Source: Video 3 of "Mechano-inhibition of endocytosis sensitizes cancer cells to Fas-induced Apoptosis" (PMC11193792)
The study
The authors combine soluble Fas ligand (sFasL), which binds the death receptor Fas, with fasudil, a clinically used Rho-kinase inhibitor that they use to alter plasma membrane tension and endocytosis. They test the combination on several human cancer cell lines and on noncancerous cells, including cardiomyocytes derived from human induced pluripotent stem (iPS) cells.

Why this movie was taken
It belongs to the tests on noncancerous cells. It shows a monolayer of iPS-cardiomyocytes after 48 hours of treatment with fasudil and sFasL together (40 µM and 400 ng/mL in the paper's viability tests; doses are not restated for the movie). A separate movie shows an untreated monolayer on tissue culture plastic. This is a single greyscale field, apparently transmitted light, with no fluorescent marker described. It has 383 frames of 696 by 520 pixels. The frame interval, total duration and scale are not given, and no clock or scale bar is visible in the first and last frames. The recording is made after treatment, so frame 1 is not the moment of drug addition.

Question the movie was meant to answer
What is the state of the cardiomyocyte monolayer after the combined treatment, and what contractile activity, if any, does it show?

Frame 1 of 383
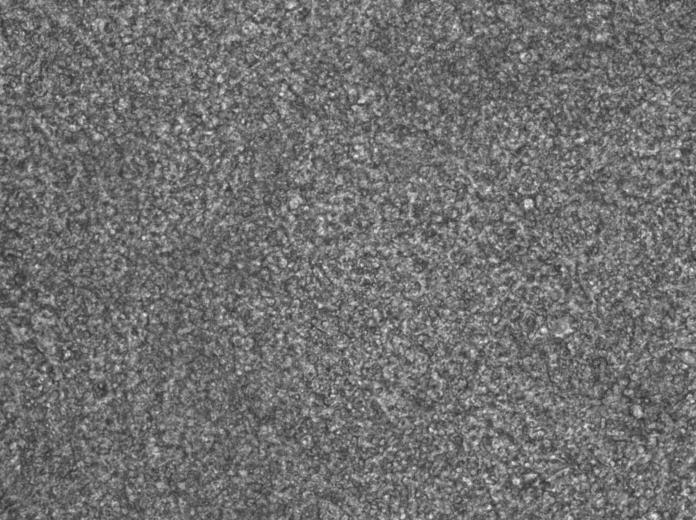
After 48 hours in fasudil and sFasL, the iPS-derived cardiomyocytes still form a continuous sheet: granular, tightly packed cytoplasm fills the field, with no bare gaps and no widespread rounding or blebbing of the kind expected if apoptosis had swept the layer. A few bright, rounded bodies sit on or in it; they could be dead cells, debris or thicker living cells, and without an untreated field or a viability dye I cannot say whether treatment caused them. Individual cell borders are not resolved.

In such cultures, pacemaker-like cells typically depolarise spontaneously, gap junctions pass the action potential between neighbours, and calcium entry triggers further release from the sarcoplasmic reticulum. Calcium binding to troponin then lets sarcomeric myosin pull on actin, while adherens junctions and desmosomes transmit the force across the sheet.

The treatment could disturb this in two ways. Fas bound by its ligand can recruit FADD and activate caspase-8, killing the cell. Fasudil inhibits Rho-kinase, lowering non-muscle myosin activity and altering membrane tension, but the sarcomeres are switched mainly by calcium and troponin, so beating could persist. One still shows an intact layer; whether it contracts, and in synchrony, requires later frames.

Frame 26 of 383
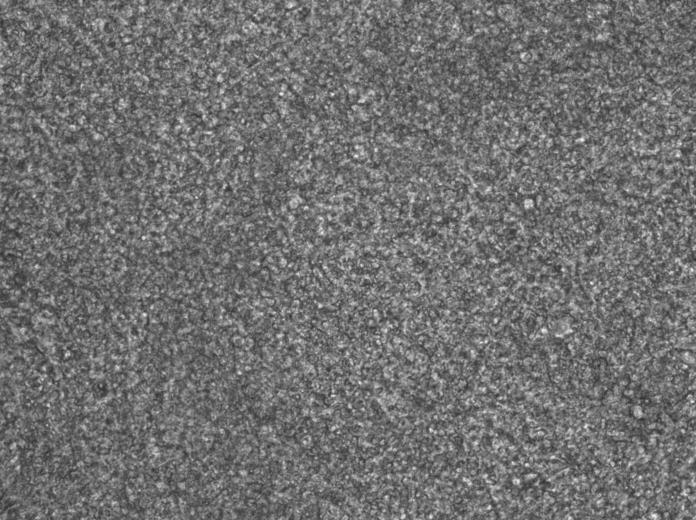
The treated sheet completes one full out-and-back excursion, so its cardiomyocytes very probably still contract after 48 hours of Rho-kinase inhibition and Fas ligation. The rounded body and its neighbours glide outward until about frame 16, travelling roughly half the body's own width, then ease back, and over frames 22 to 26 are pulled quickly inward almost to where they began. Cells on the far side move in step and about four-fifths as far, but along a different direction, and the granular texture changes as the cells move. Stage drift would carry every cell the same way, so the sheet itself is being strained.

The abrupt inward pull is the best candidate for calcium-triggered sarcomere shortening, since it starts together across the field; release of tension held elsewhere would be the alternative. One excursion, with no known frame interval, gives neither rate nor rhythm. No cell visibly rounds up, blebs or detaches, and the bright bodies persist, so I see no new death here.

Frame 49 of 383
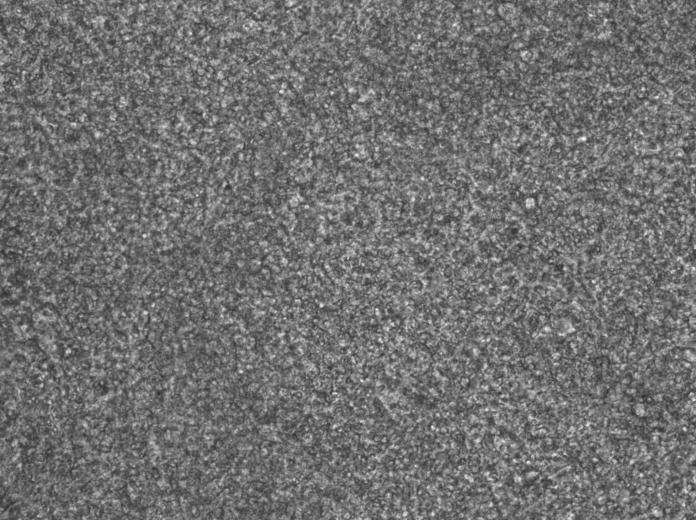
The treated sheet goes through a second excursion, so the first was not an isolated movement. The rounded body and neighbouring cells finish moving inward by about frame 28, then slide steadily outward to a furthest point near frame 45, as far as before, and by frame 49 have already come about halfway back. Cells on the far side swing with them and nearly as far, at an angle to the rounded body's path. The granular texture changes with position as it did in the first excursion, so cells are probably thickening, flattening or tilting locally; rigid stage drift would move everything equally.

The outward glide takes about 17 frames, much longer than the quick pull that preceded it. A slow lengthening after a fast stroke fits cells relaxing as calcium is cleared, although slow traction by neighbours would look similar. The return under way at frame 49 has not finished, and with no frame interval I cannot give a rate. The layer stays continuous, with no visible new rounding or detachment.

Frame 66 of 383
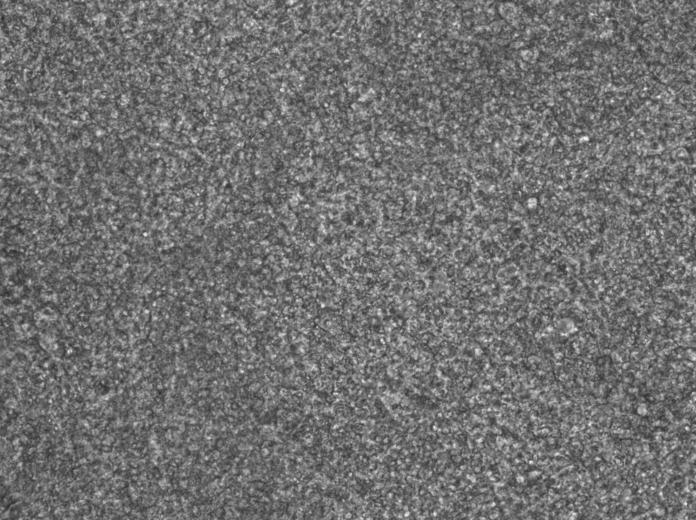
The treated cardiomyocyte sheet contracts and relaxes again, strengthening the case for beating. Around frames 50 to 53 the cells are pulled inward in a rapid stroke that the whole field shares, reach their innermost position at frame 54, then move outward without pausing to their furthest point at frame 66. Far-side cells make the same rapid stroke and the same slower return, in their own direction, so the sheet strains unevenly rather than sliding as a whole.

This repeat rules out slow creep. It fits cardiomyocytes that shorten almost together when calcium is released, then lengthen as calcium is cleared and crossbridges detach. Sarcomeres and load-bearing junctions would then still work after 48 hours of treatment. The rapid strokes, fastest near frames 24 and 51, are about 27 frames apart, but one interval does not establish a rhythm. The layer remains continuous, with no new rounding, blebbing or detachment visible.

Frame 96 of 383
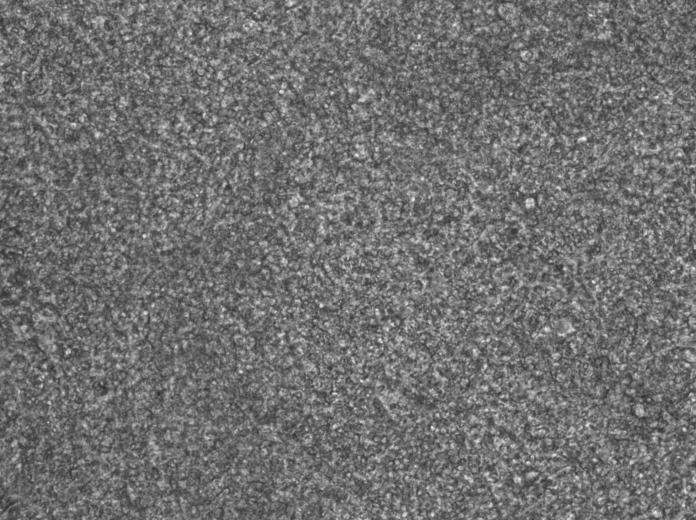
The treated cardiomyocyte sheet goes through another full cycle and starts the next, and its repeated deformation now looks like spontaneous beating. The cells leave their outermost position at frames 66 to 67, are pulled rapidly inward around frames 72 to 75, turn at frame 76, glide outward to frame 91, and by frame 96 are about halfway through the next inward movement. Far-side cells follow in step, almost as far but along a different line.

Rapid inward strokes are fastest near frames 24, 51 and 73, and another is beginning at frame 96. Spacings of 22 to 27 frames suggest a fairly regular rhythm, probably set by spontaneous depolarisation and calcium release, though the rate in seconds is unknown. Each time the inward stroke is the abrupt one and the outward glide the slow one, so inward is the likelier contraction, unless these cells are passively released or pulled by neighbours outside the field.

The cells return to the same extremes each time, so attachments hold, and no new rounding, blebbing or detachment appears.

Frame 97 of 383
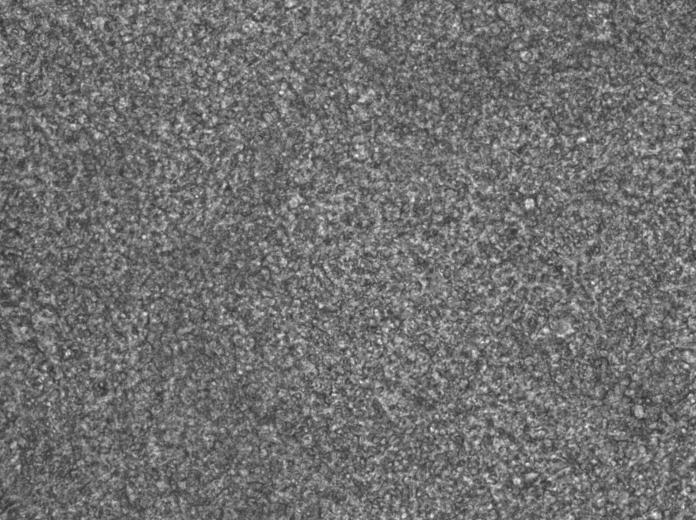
The treated cardiomyocyte sheet is caught in the fastest part of an inward stroke. Between frames 96 and 97 cells all over the field move together, three to four times as far as in a typical step of the slow outward glide, and those on the far side move at least as much as the rounded body and its neighbours. The granular texture changes at the same time, as expected if cells thicken or tilt while they shorten.

A step this large, shared across the field yet differing in direction from place to place, fits calcium release switching on sarcomeres in many coupled cells almost at once. Near-simultaneous onset implies that excitation probably crosses the sheet in about a frame or less, though passive pulling through junctions would also be quick. It comes about 24 frames after the previous stroke, in keeping with the rhythm so far. The layer stays continuous, with no visible new rounding, blebbing or detachment.

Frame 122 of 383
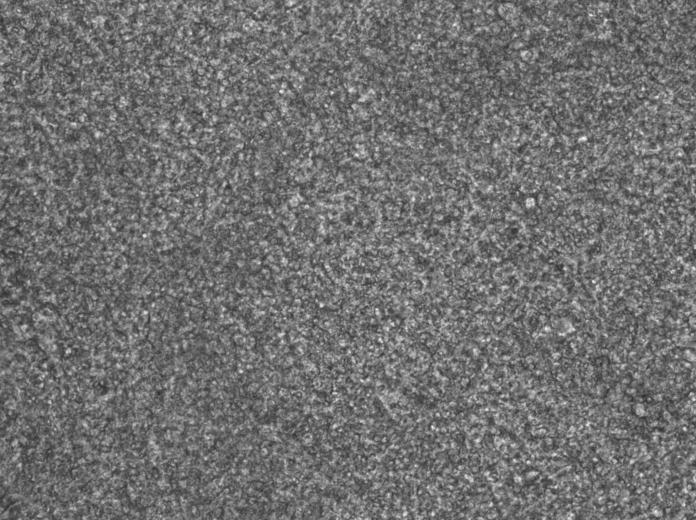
The treated cardiomyocyte sheet finishes the inward stroke caught at frame 97 and completes a full relaxation, so the beat-like rhythm continues. The rounded body and cells around it reach their innermost position at frames 100 to 101, turn at once, move outward steadily to a furthest point at frames 116 to 117, and have eased about halfway back by frame 122. Far-side cells make the matching swing, nearly as large.

The cells do not rest between strokes: movement runs straight from the end of shortening into lengthening, and then into a gentle inward return before the next stroke. The slow outward glide of about 16 frames fits sarcomeres letting go as cytosolic calcium falls and elastic attachments restore the layer's shape. Outermost positions at about frames 91 and 117 are 26 frames apart, close to the earlier spacing. No new rounding, blebbing or detachment is visible.

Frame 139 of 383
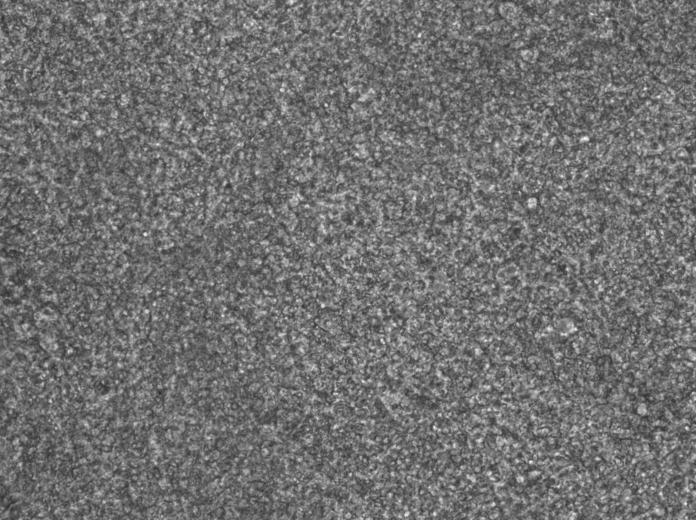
The treated cardiomyocyte sheet contracts again and relaxes, so spontaneous beating continues. The cells are pulled rapidly inward around frames 124 to 126, turn at frames 126 to 127, and then move outward without a pause, nearly reaching their outermost position by frame 139. Far-side cells make the same rapid stroke, even more sharply, followed by the same slow return, so the whole visible sheet takes part although each region moves along its own line.

This stroke comes about 27 frames after the one at frame 97, close to the earlier spacing. An abrupt shared onset followed by a longer return fits pacemaker-triggered calcium release and its slower clearance better than drift. One small forward jump at frame 131 is probably a skip in the recording, so the true return was slightly longer than it looks. No new rounding, blebbing or detachment is visible.

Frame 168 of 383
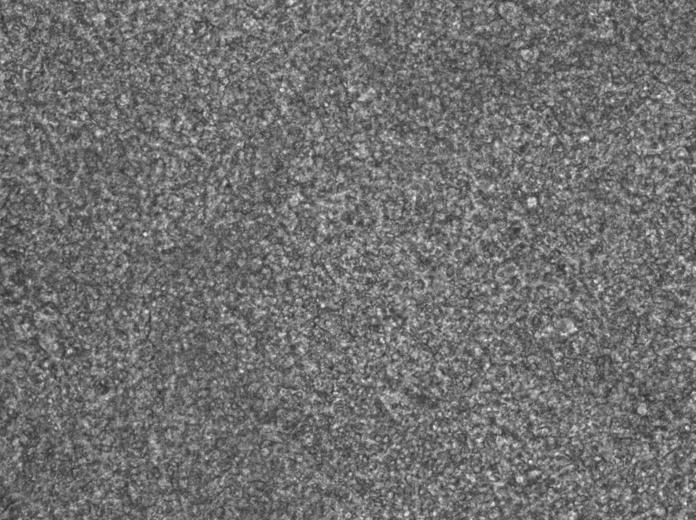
The treated cardiomyocyte sheet completes the excursion begun earlier and makes another at nearly the same spacing. The cells reach their outermost position at frames 140 to 141, are pulled rapidly inward around frames 146 to 149, turn near frame 151, and glide outward again to a furthest point at frames 166 to 167. At frame 168 they have just begun to ease back. Far-side cells swing with them over most of the same distance.

The rapid strokes near frames 124 and 147 are 23 frames apart and the outermost positions 26 apart, so the rhythm remains fairly steady, with modest variation that may be pacemaking or uneven recording. The inward stroke is again the abrupt one.

Cells regain nearly the same positions and texture at frames 139 and 168, so the deformation is reversible, probably through calcium-driven sarcomeres and elastic junctions. No new rounding, blebbing or detachment is visible.

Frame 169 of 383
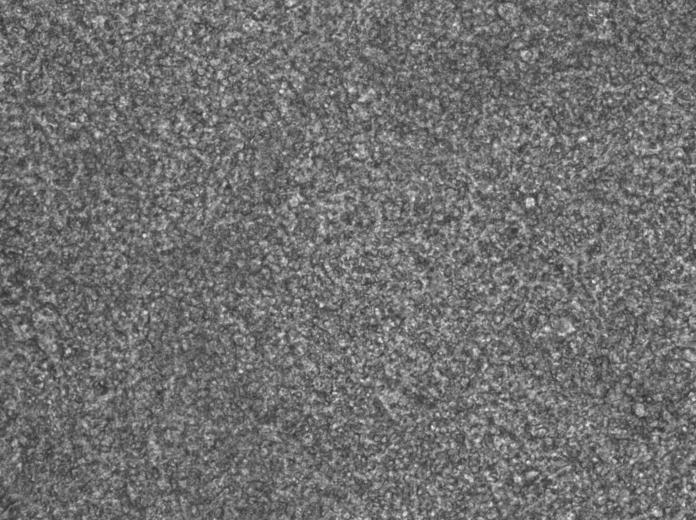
The treated cardiomyocyte sheet leaves its outward position and is about halfway inward one frame later. All regions move, the rounded body's side most, the far side about two-thirds as far, and the centre least. The movement follows the same path as earlier inward returns, but covers what took about five frames before, so the likeliest reading is that a few frames are missing from the recording here, not that the cells snapped.

The biological content is therefore the usual one: the sheet has passed its gentle inward return and is entering the rapid stroke, in which coupled cells probably shorten almost together as calcium is released. Because missing frames shorten the apparent interval between beats, small differences in spacing should not be read as irregular pacemaking. The strain differs across the layer, which uniform stage drift cannot explain. I see no new rounding or detachment.

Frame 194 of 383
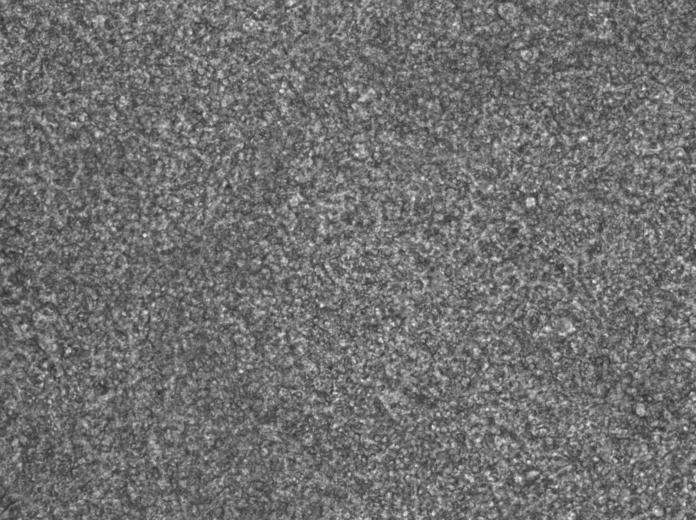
The treated cardiomyocyte sheet finishes its inward stroke, then eases outward and begins to return, keeping inward movement as the better candidate for active contraction. The rounded body and neighbouring bright bodies continue inward over frames 170 to 173, turn at frame 174, drift outward in small steps, and reach their outermost position at frames 189 to 190. Far-side cells are pulled just as abruptly at frames 170 to 171 and then swing back nearly as far, so shortening and relaxation involve the whole visible sheet.

A quick stroke followed by a slower return of about 15 frames fits calcium release engaging crossbridges almost together, then lengthening as the sarcoplasmic reticulum pumps calcium away and elastic junctions recoil.

By frame 194 these cells have shifted gently inward again, close to their frame 169 position, as they have before each earlier stroke. No new rounding, blebbing or detachment is visible.

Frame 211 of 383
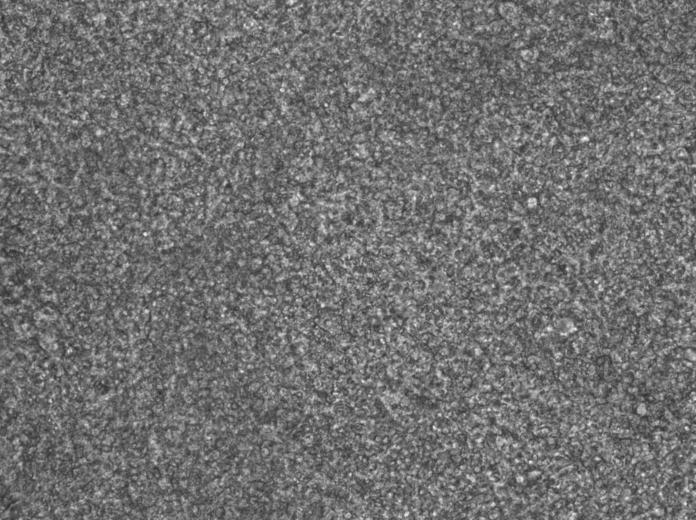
The treated cardiomyocyte sheet makes the contraction that was due after frame 194 and relaxes again, so successive strokes keep the same asymmetric shape. The rounded body and neighbouring bright bodies are pulled inward at frames 196 to 198, turn at frames 198 to 199, then ease outward in small steps, ending somewhat beyond their frame 194 position at frame 211. Far-side cells are pulled at the same moment and recover over the same frames, nearly as far.

Quick inward movement with slower return again supports inward contraction, driven by calcium release, and a longer relaxation as calcium is cleared and stretched attachments recoil. The inward strokes near frames 170 and 196 are about 26 frames apart, favouring a regular pacemaker over this stretch; the next should come near frame 222. The single-frame steps at frames 196 and 208 probably hide a frame or two missing from the recording.

The layer shows no new rounding, blebbing or detachment, so contraction remains reversible after treatment.

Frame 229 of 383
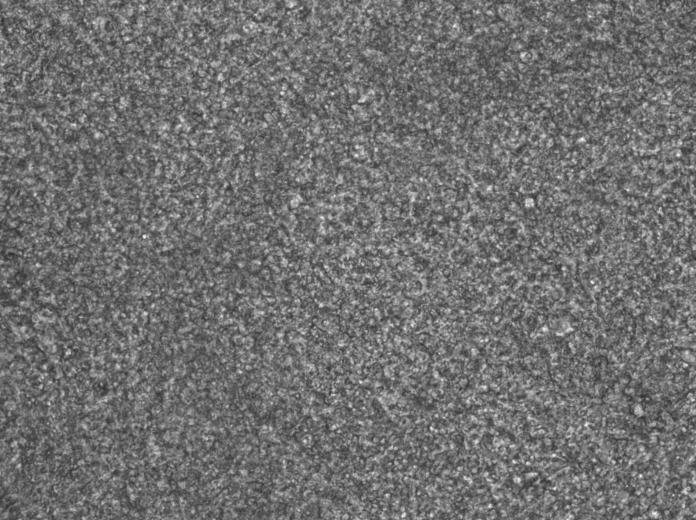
The treated cardiomyocyte sheet contracts again about when predicted, so the case for a regular pacemaker is stronger. The rounded body and neighbouring bright bodies are outermost at frames 213 to 214, ease inward, then move rapidly around frames 221 to 223 and turn at frame 225. By frame 229 they have clearly started outward again. Far-side cells make the same rapid stroke, most of the same size and along a different line. Rapid strokes near frames 170, 196 and 221 fit repeated spontaneous depolarisation at steady intervals.

As the cells move inward, their granular texture changes to the pattern seen in earlier inward phases, probably because shortening cells bunch, thicken or tilt. The inward movement has two parts, a gentle return followed by a rapid pull; the second is the likelier moment of active shortening. No new rounding, blebbing or detachment is visible.

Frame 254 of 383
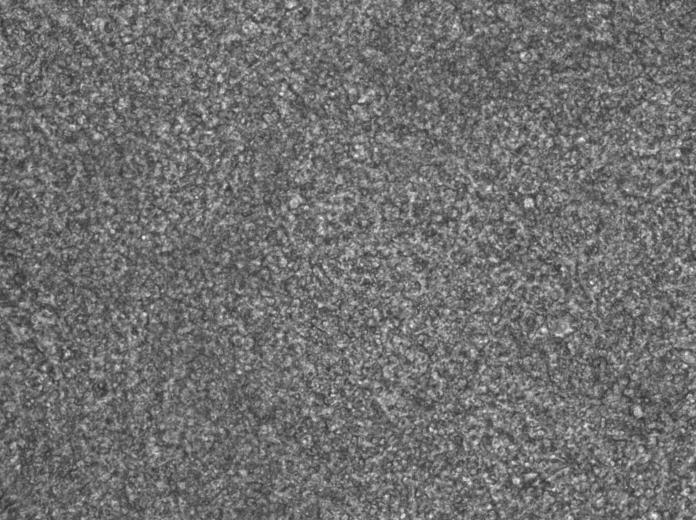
The treated cardiomyocyte sheet completes another out-and-in cycle close to schedule, so the rhythm holds. The rounded body and neighbouring bright bodies ease outward from frame 229, are furthest out at frames 241 to 242, drift gently inward until about frame 249, and are then pulled rapidly to their innermost position by frame 254. Far-side cells are pulled at the same frames and nearly as far.

The outward glide takes about 16 frames, while most of the inward travel on the far side happens within four, so the two directions are not alike and the rapid pull remains the best candidate for calcium-triggered shortening. It comes about 29 frames after the one near frame 221. The cells pass smoothly through intermediate positions from frame to frame, which argues against faster beats being sampled at successive phases to mimic a slow rhythm. The reversible strain implies working sarcomeres and intact coupling, with no visible new rounding, blebbing or detachment.

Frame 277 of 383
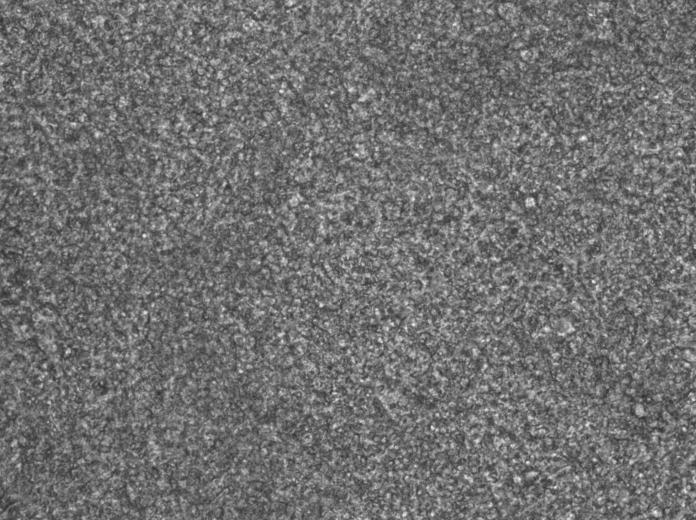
The treated cardiomyocyte sheet relaxes outward and returns toward its next contraction, adding another reversible cycle. The rounded body and the small bright landmarks beside it ease outward to a furthest point at frames 269 to 270 and by frame 277 have come back more than halfway. Far-side cells swing with them and nearly as far. They end well away from where they were at frame 254 because the sheet is now at a different stage of its cycle, so this is not drift.

The granular texture near the rounded body changes as the cells move out, reversing the change seen when they moved in, as expected if shortened cells lengthen and flatten while calcium is cleared. The inward movement is gentle until frame 276 and begins to speed up at frame 277, first on the far side, which probably marks the onset of the next stroke, about 27 frames after the last. Bright bodies persist, and no new rounding, blebbing or detachment is visible.

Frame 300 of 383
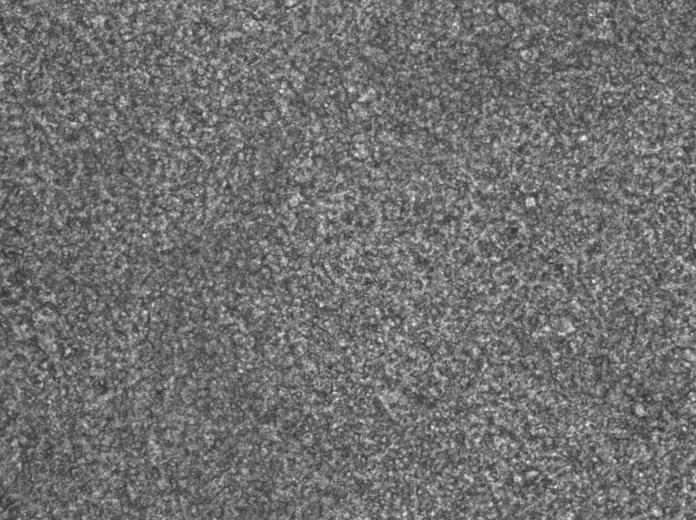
The treated cardiomyocyte sheet contracts, relaxes and returns to almost the state it had at frame 277. The rounded body and a small bright landmark near it are pulled rapidly inward over frames 278 to 280, turn at frames 281 to 282, reach their outermost position near frame 293, and ease back by frame 300. Far-side cells follow in step and nearly as far.

At frame 287 all regions leap outward at once along the usual path, by about as much as six or seven ordinary frames, so part of this relaxation is probably missing from the recording; it is not a quick outward stroke, and the apparent cycle of about 23 frames is too short for the same reason. The frames on either side show the usual slow lengthening, keeping the inward pull as the likelier contraction.

The close match in position and texture across the cycle argues for elastic recovery with little net drift. Calcium-driven sarcomeres and cell attachments probably still work. No new rounding, blebbing or detachment is visible.

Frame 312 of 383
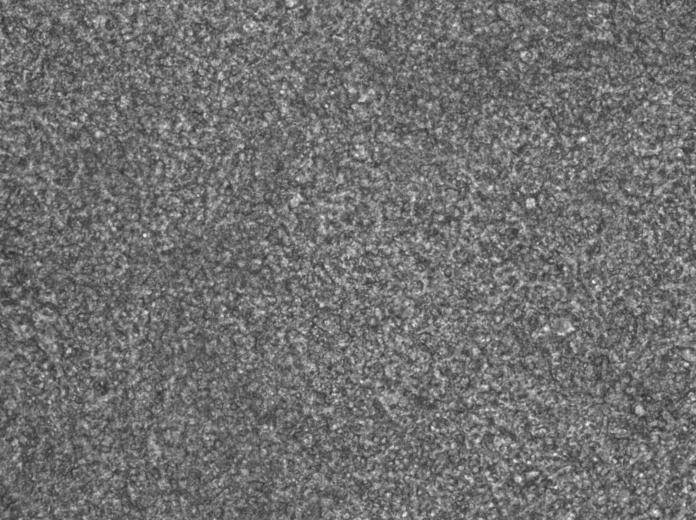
The treated cardiomyocyte sheet contracts and begins to relax, although comparing only the first and last frames would make it look still. The cells are pulled inward in a rapid stroke at frames 301 to 302, together across the field, reach their innermost position near frame 304, and by frame 312 have lengthened back to about where they started. Far-side cells make the same stroke and the same slower return.

The stroke comes about 23 frames after the one near frame 278, an interval shortened by the missing frames in the last relaxation. Its step at frame 301 is larger than usual, perhaps with a frame missing here too. A pull lasting a few frames followed by a release that is still unfinished after eight more fits calcium-triggered shortening and slower calcium clearance. The texture changes as in earlier inward phases, so the cells probably thicken or tilt as they shorten. The layer stays continuous, with no visible new rounding, blebbing or detachment.

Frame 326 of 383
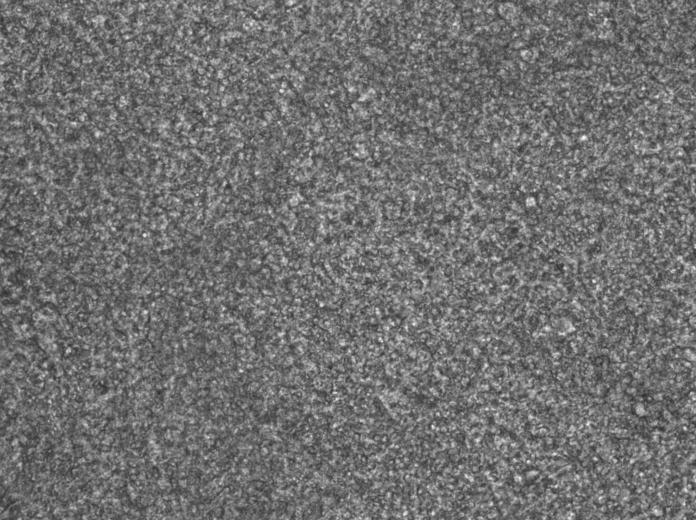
The treated cardiomyocyte sheet finishes relaxing outward and eases back, so the rhythm continues. The rounded body and bright landmarks beside it move outward through frame 315, are furthest out at about frame 320, and then drift inward to near their starting positions at frame 326. Far-side cells move with them, in their own direction, and continue to share the cycle.

The larger outward step at frame 316 spans about three ordinary frames in one and is probably another gap in the recording; the steps around it are the usual slow ones, so it does not make outward movement the active stroke. The drift back after frame 320 is gentle, as it has been before each earlier rapid pull, and probably reflects elastic attachments, or neighbouring cells, bringing these cells back before they shorten again. The outermost positions near frames 293 and 320 are 27 frames apart. I see no new rounding, blebbing or detachment.

